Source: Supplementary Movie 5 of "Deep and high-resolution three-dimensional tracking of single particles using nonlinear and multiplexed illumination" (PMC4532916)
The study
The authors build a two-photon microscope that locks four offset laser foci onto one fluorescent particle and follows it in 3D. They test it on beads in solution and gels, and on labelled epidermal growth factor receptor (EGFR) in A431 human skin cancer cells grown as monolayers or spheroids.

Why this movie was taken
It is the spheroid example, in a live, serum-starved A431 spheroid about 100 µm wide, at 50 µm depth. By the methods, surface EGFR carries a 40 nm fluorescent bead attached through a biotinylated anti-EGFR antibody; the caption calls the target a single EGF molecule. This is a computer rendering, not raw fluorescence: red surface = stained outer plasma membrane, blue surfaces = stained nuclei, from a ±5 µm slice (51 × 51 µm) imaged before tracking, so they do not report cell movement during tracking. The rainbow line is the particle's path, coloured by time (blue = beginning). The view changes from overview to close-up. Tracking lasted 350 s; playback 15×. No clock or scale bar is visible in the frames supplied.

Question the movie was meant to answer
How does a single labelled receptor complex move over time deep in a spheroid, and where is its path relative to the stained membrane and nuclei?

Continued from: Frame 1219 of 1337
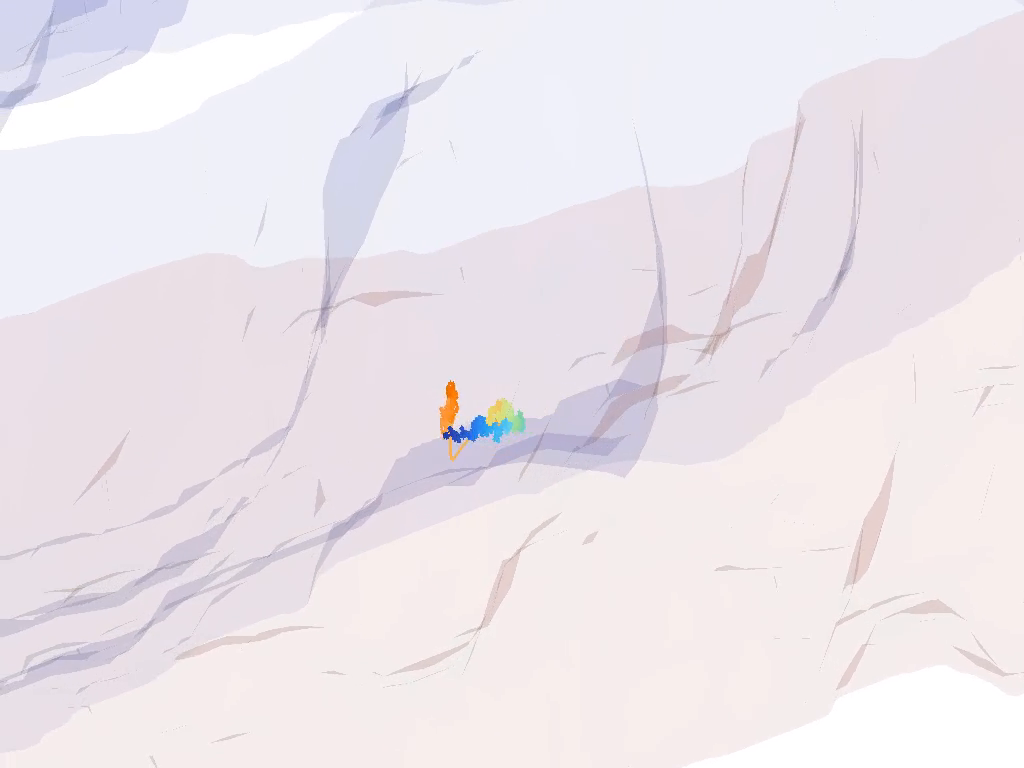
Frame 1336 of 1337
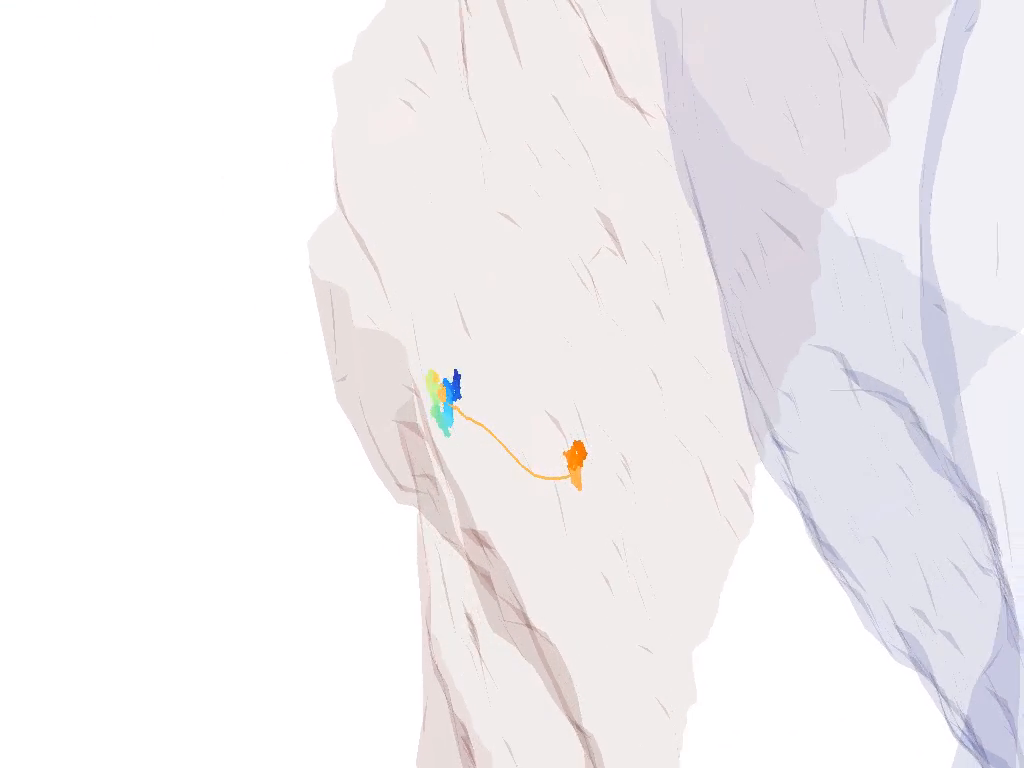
The EGFR complex makes no new movement before the movie ends: only the viewpoint turns, and the path finishes at the inner site. As the outer membrane passes through edge-on, the early wandering lies within its dense band, while the run leaves on the inner side and the second cluster sits roughly midway to the nearest nucleus. Slow motion in the membrane or cortex, then inward carriage, probably in a motor-driven endosome on a curved microtubule, remains the best reading. However, a faint membrane surface borders the endpoint in that view, so a membrane infolding is not excluded, nor is re-locking onto another bead.

The pointed look of the vertex at frame 1219 came from foreshortening, since the run closes as a smooth S-curve. The turn itself is real: taken over all viewpoints, the path swings through roughly a right angle between leaving the membrane layer and stopping. In the first cluster, mid-phase positions mark the far end and later ones loop partway back before departure, which suits hindered diffusion. Internalisation itself was never seen.

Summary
EGFR sits in the plasma membrane of A431 cells. In other work, the actin-based skeleton slows its diffusion there, endocytosis can take it in, and motors can carry it on endosomes. This movie shows one bead-tagged complex, drawn on a fixed map of a spheroid's outer layer. Until about frame 300 only the map is shown. By frame 373 the complex moves in a small hook. It makes a slow, jittery excursion of about 1 µm (frame 541), then comes partway back by frame 709. Between frames 772 and 778 it runs perhaps 2–4 µm along a smooth, bent path, then jiggles and creeps slightly at a new site until the track is complete near frame 946. Later frames only fade the map and turn the view. Spreading 350 s of tracking over the drawn frames gives about 0.5 s per frame, so the slow phase lasted about four minutes, the run about 2 s (roughly 1–2 µm per second) and the recorded pause about a minute and a half. Slow motion in the membrane or cortex, then motor-driven carriage, is the best reading.

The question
The movie answers this partly. Its answer about motion is clear: slow wandering (about 301–770), one fast excursion (772–778), then a local pause (778–946). Its answer about location is weaker. Nearly edge-on views (1162, 1165, 1315) place the wandering within the stained membrane layer and the later site on its inner side, clear of the nucleus. In frames 979, 1174 and 1336 the whole path overlies membrane, so single views mislead. The layer is far thicker than a real membrane, the map predates tracking, and deeper borders are poorly stained. Uptake is therefore inferred, not seen, and infolded membrane, cell movement or re-locking onto another bead remain possible.

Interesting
First, the complex changes abruptly from wandering to a run, then stops before reaching the nucleus. An endosome may have engaged motors and then detached or become tethered; the speed matches long, mostly dynein-driven passages of early endosomes elsewhere (PMC3167862). The study's monolayer movie also shows slow motion, a run within a few seconds and a pause, whereas its 90 µm-deep spheroid movie shows a slow, jittery path to the nucleus. I am moderately confident in directed transport, less in an endosome. Track with microtubules and Rab5 labelled, add nocodazole or a dynein inhibitor, and use a pH-sensitive tag to time uptake.

Second, the complex doubles partway back before leaving (709, 1336), staying more than half a micrometre from its start. Membrane-skeleton compartments could hold and release it, as could a bead crosslinking receptors. I am fairly sure of the reversal, unsure of its cause. Compare monovalent probes, perturb actin, and track fixed cells to measure error, especially along the depth axis.

Third, membrane dye marks the outer boundary but barely the inner cell borders, and at one fold it surrounds nuclear signal (frame 1). Tight outer contacts may block dye, and the folded cell may be damaged. My confidence is low. Test with graded-size dextrans, a dead-cell dye and junction staining.

